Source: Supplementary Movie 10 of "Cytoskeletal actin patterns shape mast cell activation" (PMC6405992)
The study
The authors let rat basophilic leukemia (RBL-2H3) cells, a mast cell model, settle on glass coated with TNP-BSA and IgE, which activates them through their IgE receptors (FCεR), and film the cortical actin network at the contact with the glass.

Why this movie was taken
It is part of the work on which molecules accompany small, bright F-actin structures that the authors call actin patterns (vortices and asters). Live cells stably express Lifeact-citrine (F-actin, cyan) and MRLC2-Halo with TMR dye (myosin-II, magenta). No drug treatment is stated. Single-panel, two-colour zoom of the basal plane by eTIRF-SIM, which images only about the lowest 100 nm. Frames are 5 s apart; the printed clock runs from 0 to 410 s and is not stated to be time since contact. Scale bar 1 µm.

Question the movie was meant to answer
Where is myosin-II relative to an actin pattern, and how do the two signals change over time?

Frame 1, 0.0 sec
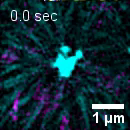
The contact cortex of this mast cell is a thin actin network pressed against the membrane, in which nucleators such as Arp2/3 and formins build filaments while cofilin and other factors take them apart. Myosin-II assembles into bipolar minifilaments that slide antiparallel filaments and contract the network. Here the TNP-BSA and IgE on the glass engage FcεRI, whose signalling is known to drive actin remodelling during mast cell spreading. The experiment asks whether myosin-II sits in an actin pattern and could gather it by contraction, or lies elsewhere while the pattern forms by local polymerization.

At the start, the cell already has a mature-looking pattern: a dense F-actin core about 1 µm across with short arms and small satellite foci, which looks more like an aster than a ring or vortex. Lifeact is saturated there, so its inner architecture is hidden. Fainter bundles outside point roughly toward the core, so the two may be mechanically linked, though one frame cannot show flow. Myosin-II is not detectable in the core; its puncta and short clusters, probably groups of minifilaments, lie mostly 1 µm or more from its centre, many along the bundles. Peripheral myosin could still pull on the core through those bundles, so its absence from the core does not rule out contraction.

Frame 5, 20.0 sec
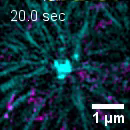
The actin pattern is losing filament mass, with net disassembly now outpacing polymerization. Over 20 s the Lifeact core shrinks from about 0.9 to 0.5 µm wide, losing more than half its area, sheds its side arms and opens a dimmer notch, leaving a smaller, lobed remnant. The upper satellite fades almost in place instead of merging with the core, which favours filament turnover, probably severing by cofilin-like factors, over simple contraction. Movement out of the thin imaged layer could also dim the core.

Radial bundles become clearer around the core, especially above it. Lifeact there rises by about half while the rest of the cell stays level in the wider movie of this cell (Movie 9), so the change is local and not display rescaling. Actin released from the pattern may feed the bundles, though image reconstruction can also darken the surroundings of a very bright core.

Myosin-II is still undetectable in the core, but on one flank its puncta increase, and by 20 s a cluster lies about 0.6 µm from the core's centre. The elongated cluster on the opposite lower flank drifts about 0.15 µm outward, so myosin is not converging uniformly. Local recruitment or sliding could explain the nearer cluster; whether it helps dismantle the core is unresolved.

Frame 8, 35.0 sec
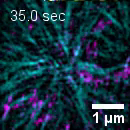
The actin pattern has almost completely disassembled, while the network around it survives. Most of the loss is abrupt: within 5 s of the last note the saturated Lifeact core breaks into two small foci, and by 35 s only a faint speck remains among thin filaments. The radial bundles stay in the imaged layer and still point at the vacated centre, so the membrane there has not simply lifted off the glass. Local severing and depolymerization is the likeliest cause, although the core alone could have moved upward. In the wider movie of the same cell (Movie 9), most other patterns are still bright at this time, so this loss is local.

Myosin-II becomes more prominent mainly after this collapse. The flanking cluster grows and brightens about 0.8 µm from the former centre, beside a thickening actin band, and new puncta appear above the old core, some overlapping bundles. Faint signal reaches within about 0.4 µm, but no myosin focus replaces the core. This order suggests that minifilaments assemble on the remaining bundles as the dense actin goes, though nearby myosin could have helped break it. The same rise appears in the wider movie, so display scaling does not explain it.

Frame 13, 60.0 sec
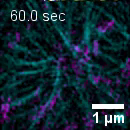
Myosin-II now occupies the site the actin pattern left, so it arrives after the core has gone. The flanking cluster peaks at 40 s and then breaks up. Meanwhile, on the upper flank, an F-actin-rich bundle tip gains MRLC2 signal, and by 50-55 s a chain of puncta runs from there into the former centre. At 60 s dim, scattered myosin lies within about 0.5 µm of that centre, which is poor in F-actin and bordered by bundle ends; no compact core has re-formed. Minifilaments could be assembling locally or sliding along bundles, and 5 s sampling cannot separate these. The elongated cluster beside the chain stays nearly in place, which argues against wholesale inward flow.

The surrounding network also reorganizes: the thick flanking actin band is lost, while below the old core scattered myosin lines up along a curved bundle that becomes clearer by 55 s. Myosin probably helps bundle these filaments, though it may simply bind bundles formed by crosslinkers. The general Lifeact dimming may partly be bleaching.

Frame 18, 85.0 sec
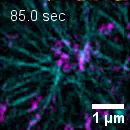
Myosin-II is consolidating at the vacated centre, turning the dim scatter of 60 s into two dense groups at the ends of the radial bundles. On one side, MRLC2 brightens between 65 and 75 s just beyond the tip of the upper bundle, then holds as paired, roughly parallel strands. The brighter one is about 0.6 µm long, longer than a typical single minifilament (about 0.3 µm), so it probably contains several. Its upper part overlaps F-actin, while its lower end is mostly myosin. On the opposite side, diffuse signal condenses into compact puncta near the tips of the converging lateral bundles.

Both groups grow nearly in place while MRLC2 elsewhere in the field hardly changes, which favours local assembly or capture over long-range inward flow, although 5 s sampling could miss fast sliding. The middle of the curved lower bundle loses most of its MRLC2 but keeps its actin, so it does not need dense myosin to persist. Despite the concentrated myosin, no compact F-actin core has re-formed here.

A new bright F-actin focus does appear at the field's lower edge, partly behind the scale bar, at 65 s. No MRLC2 builds up in it, which fits filament nucleation without a myosin core.

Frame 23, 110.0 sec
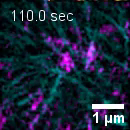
Myosin-II keeps consolidating around the vacated centre, but its two groups do not draw together. Beside the converging lateral bundles, separate MRLC2 puncta pack into one dense cluster about 0.5 µm across by 100 s. Opposite, the paired strands broaden and touch at 95 s. The inner one then fades, leaving by 105-110 s a single strand farther out that still overlaps F-actin. Stacking or merging of neighbouring minifilaments could explain both changes, as could selective turnover of the inner strand.

Both groups also shift by about 0.15-0.25 µm in the same direction, away from the lateral bundles, while the distance between them stays near 0.7 µm. That shared movement suggests they ride on a slowly moving network, and it gives no sign of net contraction onto one point. Other puncta spread into a row away from the centre along the upper flank, by outward movement or new assembly.

The lateral actin bundles dim from about 95 s while the lower bundle stays comparatively distinct, suggesting selective bundle loss on top of any bleaching. The compact myosin cluster contains little visible F-actin, and no actin core returns, so dense myosin still has not rebuilt the pattern.

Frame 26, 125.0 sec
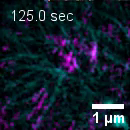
Myosin-II is now rearranging within its existing groups rather than gathering further. The dense MRLC2 cluster holds until 120 s, then loosens by 125 s into separable puncta and a short strand on its inner edge, so it was probably a loose stack of minifilaments rather than one solid body. The opposite strand narrows and loses signal at its lower end while its upper part stays bright, which suggests selective turnover. Both groups shift about 0.1 µm further in the same direction, leaving the gap nearly unchanged. That points to local network movement, not contraction between them.

Below the old centre, a compact myosin cluster resolves by 120 s into roughly parallel rows up to 1 µm long, aligned with the neighbouring actin bundle. Minifilaments may be spreading or reassembling along filaments there. That bundle looks fainter at 125 s, but Lifeact dims across the whole field and the bundle still stands out from its surroundings, so it has not clearly dissolved.

No actin core has returned at the centre. At the field's lower edge, however, the bright F-actin enlarges into a lobed second pattern, which reaches about 0.3 µm² in the wider movie of this cell (Movie 9). MRLC2 in it is no higher than around it, so it grows without a myosin core.

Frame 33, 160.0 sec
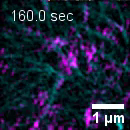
Myosin-II stays at the vacated centre but keeps rearranging, with no lasting contraction onto one point. The dense MRLC2 cluster repacks by 130-135 s, then reopens into short strands almost in place. The opposite strand broadens from 140 s, resolves into two parallel strands by 155 s and is ragged by 160 s. Its inner addition narrows the gap slightly, which fits minifilaments assembling or being captured alongside existing ones better than wholesale inward movement. On the upper flank, scattered puncta gather on F-actin.

The lower actin bundle persists and is straight by 150-155 s. Myosin appears at its inner end by 160 s, after the bundle is clear, while the neighbouring parallel rows break up into a compact cluster.

At the field's edge, the second F-actin pattern peaks at about 130-135 s and then pulls back its lobe, losing roughly a third of its area by 155 s in the wider movie (Movie 9). A myosin cluster about 1 µm away grows as it shrinks. This resembles the first pattern's loss, but a causal link is unproven.

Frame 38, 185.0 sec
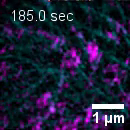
Myosin-II is now denser on one side of the vacated centre and looser on the other. The ragged strand beyond the upper bundle repacks within 5 s and by 185 s is a compact MRLC2 cluster about 0.35 by 0.6 µm. The group beside the lateral bundles holds a V of short strands until about 175 s, then loosens and dims. Their spacing changes little, about 0.65 µm, so minifilaments are probably stacking and turning over locally; exchange between groups cannot be excluded.

Actin bundles thin without a matching myosin gain. The lower bundle is interrupted from about 165 s and by 185 s is reduced to a short inner segment that still carries MRLC2 and a separate lower piece. The bright tip of the lateral bundles fades.

The second F-actin pattern leaves the field by about 170 s but does not dissolve: in the wider movie of this cell (Movie 9) a compact remnant stays just beyond the edge. The neighbouring myosin cluster weakens and partly recovers beside it, without replacing it. No pattern has re-formed at the old centre.

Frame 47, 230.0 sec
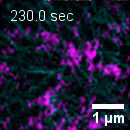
Myosin-II is accumulating in several separate clusters around the vacated centre, not contracting to one point. The rise is no longer special to this site: MRLC2 is also increasing across the rest of the contact zone in the wider movie of this cell (Movie 9), which suggests a cell-wide build-up of minifilaments on the basal cortex.

The group beside the lateral bundles, loose at 185 s, regains MRLC2 by 190-200 s and stays broad and dense. The opposite compact cluster opens into two prongs joined at a base, clearest at 215 s and 230 s, with puncta appearing below it. The gap between the two narrows by only about 0.05 µm. About 1 µm outward, a ring-like set of puncta packs into a dense cluster, mostly after 200 s. Local stacking and turnover of minifilaments probably explain these changes, though short-range contraction could help close the ring.

F-actin follows a different course. A lateral bundle sharpens by 200 s into a straight strand about 1 µm long with almost no myosin, so crosslinkers or formin-driven elongation probably maintain it. The lower bundle's inner segment lasts until 220 s, then is reduced to scattered myosin puncta by 230 s. Again, no actin pattern has re-formed here.

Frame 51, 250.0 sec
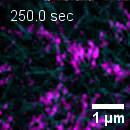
Myosin-II is filling the gap between its two central groups, so they now form one nearly continuous band of short, roughly parallel strands. MRLC2 signal bridges them most clearly from 245 s, while the band's outer edge on the strand side barely moves and the other group shifts inward by only about 0.1 µm. That favours new minifilaments assembling or being captured between existing stacks, although short-range sliding probably contributes. The two-pronged form changes at every time point, and the strands remain separate, so this is not a collapse to one point.

Other clusters loosen meanwhile. The outward cluster that closed up by 230 s opens into separate puncta, so its packing was temporary. On the upper flank, a compact group thins into a line by 250 s, with puncta extending down a faint actin strand; minifilaments may be redistributing along filaments.

The straight lateral actin strand persists with little myosin, and no actin core forms beneath the denser myosin.

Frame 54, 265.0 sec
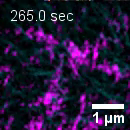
Myosin-II is condensing from a bridged band into a denser body and a thin strand. The bridge between its central groups is fullest at 255 s and only partly thins at 260 s. By 265 s the group nearer the straight lateral actin strand is a dense body with a tapered tail, its inner side extending across the old gap, while the opposite group is reduced mainly to a separate strand about 0.8 µm long. The inner prong may have joined this body by a shift of about 0.1 µm, or turned over. The old gap therefore stays filled with myosin, and a narrower gap now lies beside the remaining strand.

Elsewhere, scattered puncta below the upper flank give way by 265 s to a thin, slightly curved strand carrying both Lifeact and MRLC2 toward the lower cluster. Minifilaments are probably aligning along one actin bundle there, and could transmit tension between clusters, though no net convergence is visible. On the upper flank, the thinned line thickens again into discrete clusters.

The lateral actin strand remains myosin-poor, and no actin core forms.

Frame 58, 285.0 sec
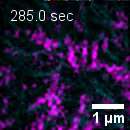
Myosin-II beside the vacated centre is reordering from a dense body into a striped array. The body loosens into a mesh of puncta at 270 s, condenses into a V by 275 s, and by 280-285 s resolves into two strands beside the existing one. The three run roughly parallel, about 0.3-0.4 µm apart, and hold nearly in place. They lie about 0.5-1.1 µm from the middle of the former core, which itself now has little myosin.

That spacing is close to a minifilament's length, and MRLC2 sits near the heads at its two ends. The stripes may therefore be rows of heads in side-by-side minifilaments aligned in register, as in the myosin stacks seen in other cells (PMC7365473). If so, their axes lie across the stripes, and earlier notes' readings of strands as minifilaments lying lengthwise may be wrong for some of them. Local realignment or exchange of minifilaments could produce this; 5 s sampling cannot separate them.

The outer stripe's foot joins the neighbouring outward cluster by 280 s. The curved strand toward the lower cluster loses most of its myosin from 275 s, so that link was short-lived. No actin core re-forms.

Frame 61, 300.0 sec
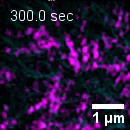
Myosin-II holds its striped array beside the vacated centre for another 15 s, making it steadier than the bridge or dense body before it. The three MRLC2 stripes keep their 0.3-0.4 µm spacing while each one fluctuates. The middle stripe loosens at 290 s and recovers, and the inner one breaks into puncta at 295 s, then re-forms by 300 s as a tilted line about 1.1 µm long. The outer stripe separates from its foot. This fits minifilaments exchanging within a register that outlasts them, and the nearly constant spacing shows no contraction between stripes. Spacing alone cannot prove stacking, because the stripes could also follow unresolved actin bundles.

Elsewhere, myosin becomes more linear: the outward cluster thins to a line meeting the outer stripe's foot, and a diagonal row of puncta emerges beside the lower cluster from 295 s. Puncta also line up below the upper flank, where a faint actin strand lay at 285 s. Meanwhile, the actin strand running outward below the stripes becomes diffuse without gaining myosin, and no actin core re-forms.

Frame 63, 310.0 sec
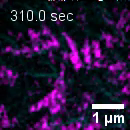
Myosin-II is lengthening into more continuous strands, while the striped array keeps its register. The inner MRLC2 stripe, lumpy at 300 s, becomes a smooth tilted line about 1.2 µm long by 310 s. The middle stripe loosens at 305 s and recovers, and the outer one is most compact at 305 s and then breaks up slightly. Spacing stays near 0.3-0.4 µm as the array shifts together by only about 0.05 µm, which again fits exchange within a held arrangement and gives no sign of contraction. The outer stripe's link to the outward cluster is lost by 305 s.

The lower cluster gains the diagonal row as a continuous arm, probably as minifilaments add at the junction. It also extends a thin line of myosin toward the array, past the inner end of the lateral actin strand. That strand straightens over the same interval but stays myosin-poor along its length, so tension at its end is possible but unproven. No actin core re-forms.

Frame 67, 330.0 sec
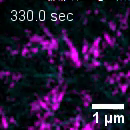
Myosin-II is losing the even order of its striped array from the far side, while the inner stripe endures. The middle and outer MRLC2 stripes blur at 315 s, when the whole field softens, so that step may partly be focus or motion. But they are still clumped in sharper frames at 320 s. By 330 s the middle stripe is shorter and dimmer, and the outer one has re-formed leaning the other way, so the array fans apart at its upper end. Mid-stripe spacing stays near 0.3-0.4 µm, so minifilaments are probably exchanging and reorienting rather than contracting together. The inner stripe keeps its place, perhaps because its filament support is more stable.

The lower cluster's continuous arm breaks up by 325-330 s into short, partly parallel strands, so that link was temporary. Its thin line toward the array is interrupted, then returns in place beside the myosin-poor lateral actin strand, suggesting a persistent track. No actin core re-forms.

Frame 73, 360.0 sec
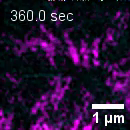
Myosin-II restores the order of its striped array, so the fanning at 330 s was a temporary disturbance rather than the start of its breakdown. The outer MRLC2 stripe straightens by 335-340 s, and the middle one leans to meet the inner stripe's foot at 340 s, then separates within 5 s. By 360 s three distinct stripes again lie about 0.35 µm apart, still lumpy. Minifilaments probably tilt and exchange while something, perhaps stacking contacts or shared actin, restores the register.

The thin myosin line from the lower cluster is continuous at 335-340 s, breaks up from 345 s and is gone by 360 s, leaving a forked end near the lateral actin strand. Focus drops at 345-355 s and has only partly recovered at 360 s, so the timing is uncertain and a very faint line could be missed. With that caution, the loss weakens the idea of a persistent track. The array stays put without that link, so it does not visibly depend on it. The lateral actin strand remains thin and myosin-poor, and no actin core re-forms.

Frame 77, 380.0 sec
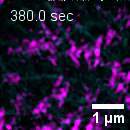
Myosin-II keeps its striped array in place beside the vacated centre but shifts contacts between stripes. The outer MRLC2 stripe, lumpy at 360 s, fuses by 370-375 s into a smooth line about 0.9 µm long. Meanwhile the inner stripe broadens toward the middle one, then splits into short branches by 380 s. The middle stripe then leans the other way, nearly meeting the outer stripe's foot. Such a reversal within 5 s fits minifilaments tilting and exchanging between neighbours better than steady contraction of the array.

The lower cluster condenses at 365 s into two bodies, though part of this sharpening is returning focus. Its inner body sends a short myosin strand to the lateral actin strand's inner end by 375-380 s, renewing that contact but not the line to the array. Myosin also packs at the actin strand's outer end at 380 s, while its length stays myosin-poor. The strand could be under tension between these clusters, but it shows no shortening.

On the upper flank, a diagonal myosin line breaks into puncta from 370 s. Faint actin strands become more visible above the array, probably because focus returns, but no core re-forms.

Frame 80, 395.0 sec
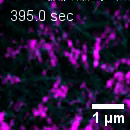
Myosin-II re-separates its striped array within 5 s, so the leaning and bridging at 380 s was a brief exchange of contacts. By 385 s the middle MRLC2 stripe has left the outer stripe's foot, and it then thins around one bright punctum. The outer stripe becomes a straight line about 0.8 µm long, while the inner one opens into a small mesh. Spacing is again about 0.3-0.4 µm, which favours a register that outlasts changes in individual stripes over progressive contraction.

On the upper flank, a short myosin segment grows by 390 s into a strand about 0.7 µm long, roughly parallel to the array but about 0.6 µm from its inner stripe. Minifilaments may be adopting a shared local orientation there. The outward cluster's straight strand breaks up, and puncta now bridge part of the gap to the outer stripe's foot.

The lower cluster's inner body compacts while still touching the lateral actin strand, which keeps its length and stays myosin-poor, so any tension there produces no visible shortening. No actin core re-forms.

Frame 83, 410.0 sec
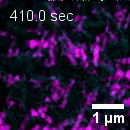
Myosin-II is still exchanging between stripes beside the vacated centre, and it now blurs the array's even register. The inner and middle MRLC2 stripes mesh by 405 s. By 410 s they form a fan of tilted strands, including a diagonal about 1 µm long that partly overlaps F-actin. The outer stripe stays in place but shortens, and the puncta toward the outward cluster fade. With that stripe fixed, local tilting and reassembly fit better than contraction of the whole array.

The lower cluster's compact inner body opens from 400 s into a V, one arm still reaching the lateral actin strand's inner end. That actin strand persists to the last frame with little loss of signal, so it does not depend on the cluster staying compact.

Over the whole movie, the actin pattern collapses before myosin fills its site, and myosin never forms a focus within the dense core. Myosin at the exact old centre peaks at about 95-110 s and is almost gone again by 360-400 s, while MRLC2 rises over the rest of the field. About six minutes of myosin rearrangement rebuild no core. The first pattern's assembly was not filmed, so myosin's role there remains open, but the second pattern at the field's edge grew without MRLC2 building up in it.

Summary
On the IgE-coated glass, this mast cell balances actin polymerization against disassembly in a thin contact cortex, where myosin-II minifilaments can bind, bundle and pull filaments. The movie opens with a mature aster-like pattern, its Lifeact core saturated and its myosin-II confined mainly to the surroundings. The core shrinks from 0 to 20 s, breaks into small foci by 25 s and is almost gone by 35 s, while radial bundles persist and brighten. Severing and depolymerization probably cause this, although the core could have left the imaged layer.

MRLC2 signal then enters the vacated site by 50-60 s and forms two groups by 85-110 s, while the rest of the field hardly changes. The groups shift together by about 0.2-0.3 µm, loosen, repack and bridge from about 245 s. From about 280 s they form three stripes beside the old core that keep roughly 0.3-0.4 µm spacing, until meshing blurs them by 405-410 s. Myosin-II never contracts to one lasting focus, and no core re-forms there.

At the field's edge a second F-actin pattern appears at 65 s, is largest at 130-135 s and withdraws from view by 170 s. The wider movie of this cell (Movie 9) shows it persisting just outside until about 240 s. There, nearly all bright patterns across the contact zone are lost by about 320 s, while mean MRLC2 roughly doubles. The central collapse is thus an early, local case of a cell-wide change.

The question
Myosin-II lies around the dense actin pattern, mostly 1 µm or more from its centre at 0 s, with one cluster about 0.6 µm away by 20 s. The signals then change in sequence: F-actin collapses by 35 s, and myosin-II occupies the centre by 50-60 s, becoming dense by 85-110 s. That local excess is temporary: the exact old centre is nearly myosin-free by 360-400 s, while MRLC2 elsewhere keeps rising.

The published description of Movie 10 speaks of peripheral myosin during assembly, but the central pattern here is only seen disassembling. Assembly is visible only in the second pattern, partly behind the scale bar, where MRLC2 stays at the level of its surroundings. This agrees with HeLa cells, where myosin sat on the bundles around vortices and blocking ROCK did not change the patterns (PMC5316839).

The movie argues against dense myosin-II within a mature or growing core, and against its accumulation being sufficient to rebuild one here. It does not exclude pulling from the periphery. Saturation, bleaching, brief focus losses (315 s and 345-360 s) and an MRLC2 display gain that grows about 1.5-fold relative to the wider movie limit intensity comparisons, though the wider movie confirms the rise.

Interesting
1. Myosin-II stripes. Their spacing, close to a minifilament's length, suggests side-by-side minifilaments in register. Confidence is moderate for the pattern, low for the cause. Labelling the heads and tails of the myosin heavy chain separately would test whether minifilaments span the gaps.

2. Myosin-II fills the vacated site, then leaves its centre. Core loss may free binding sites or remove dense, branched actin that excludes minifilaments. Confidence is high for the order here, low for causation. Aligning many collapses in time, with and without acute Arp2/3 inhibition, would test this; single-molecule tracking could separate assembly from sliding.

3. A myosin-poor lateral actin strand. It stays recognizable from about 200 s to the end, about 1 µm long, often with myosin at its ends, while sliding sideways by about 0.25 µm. Crosslinkers or formins may maintain it. Confidence is moderate for low myosin, low for mechanism. Imaging α-actinin, fascin and formins, then inhibiting formins, would test its support; laser cutting and recoil would test whether it bears tension.

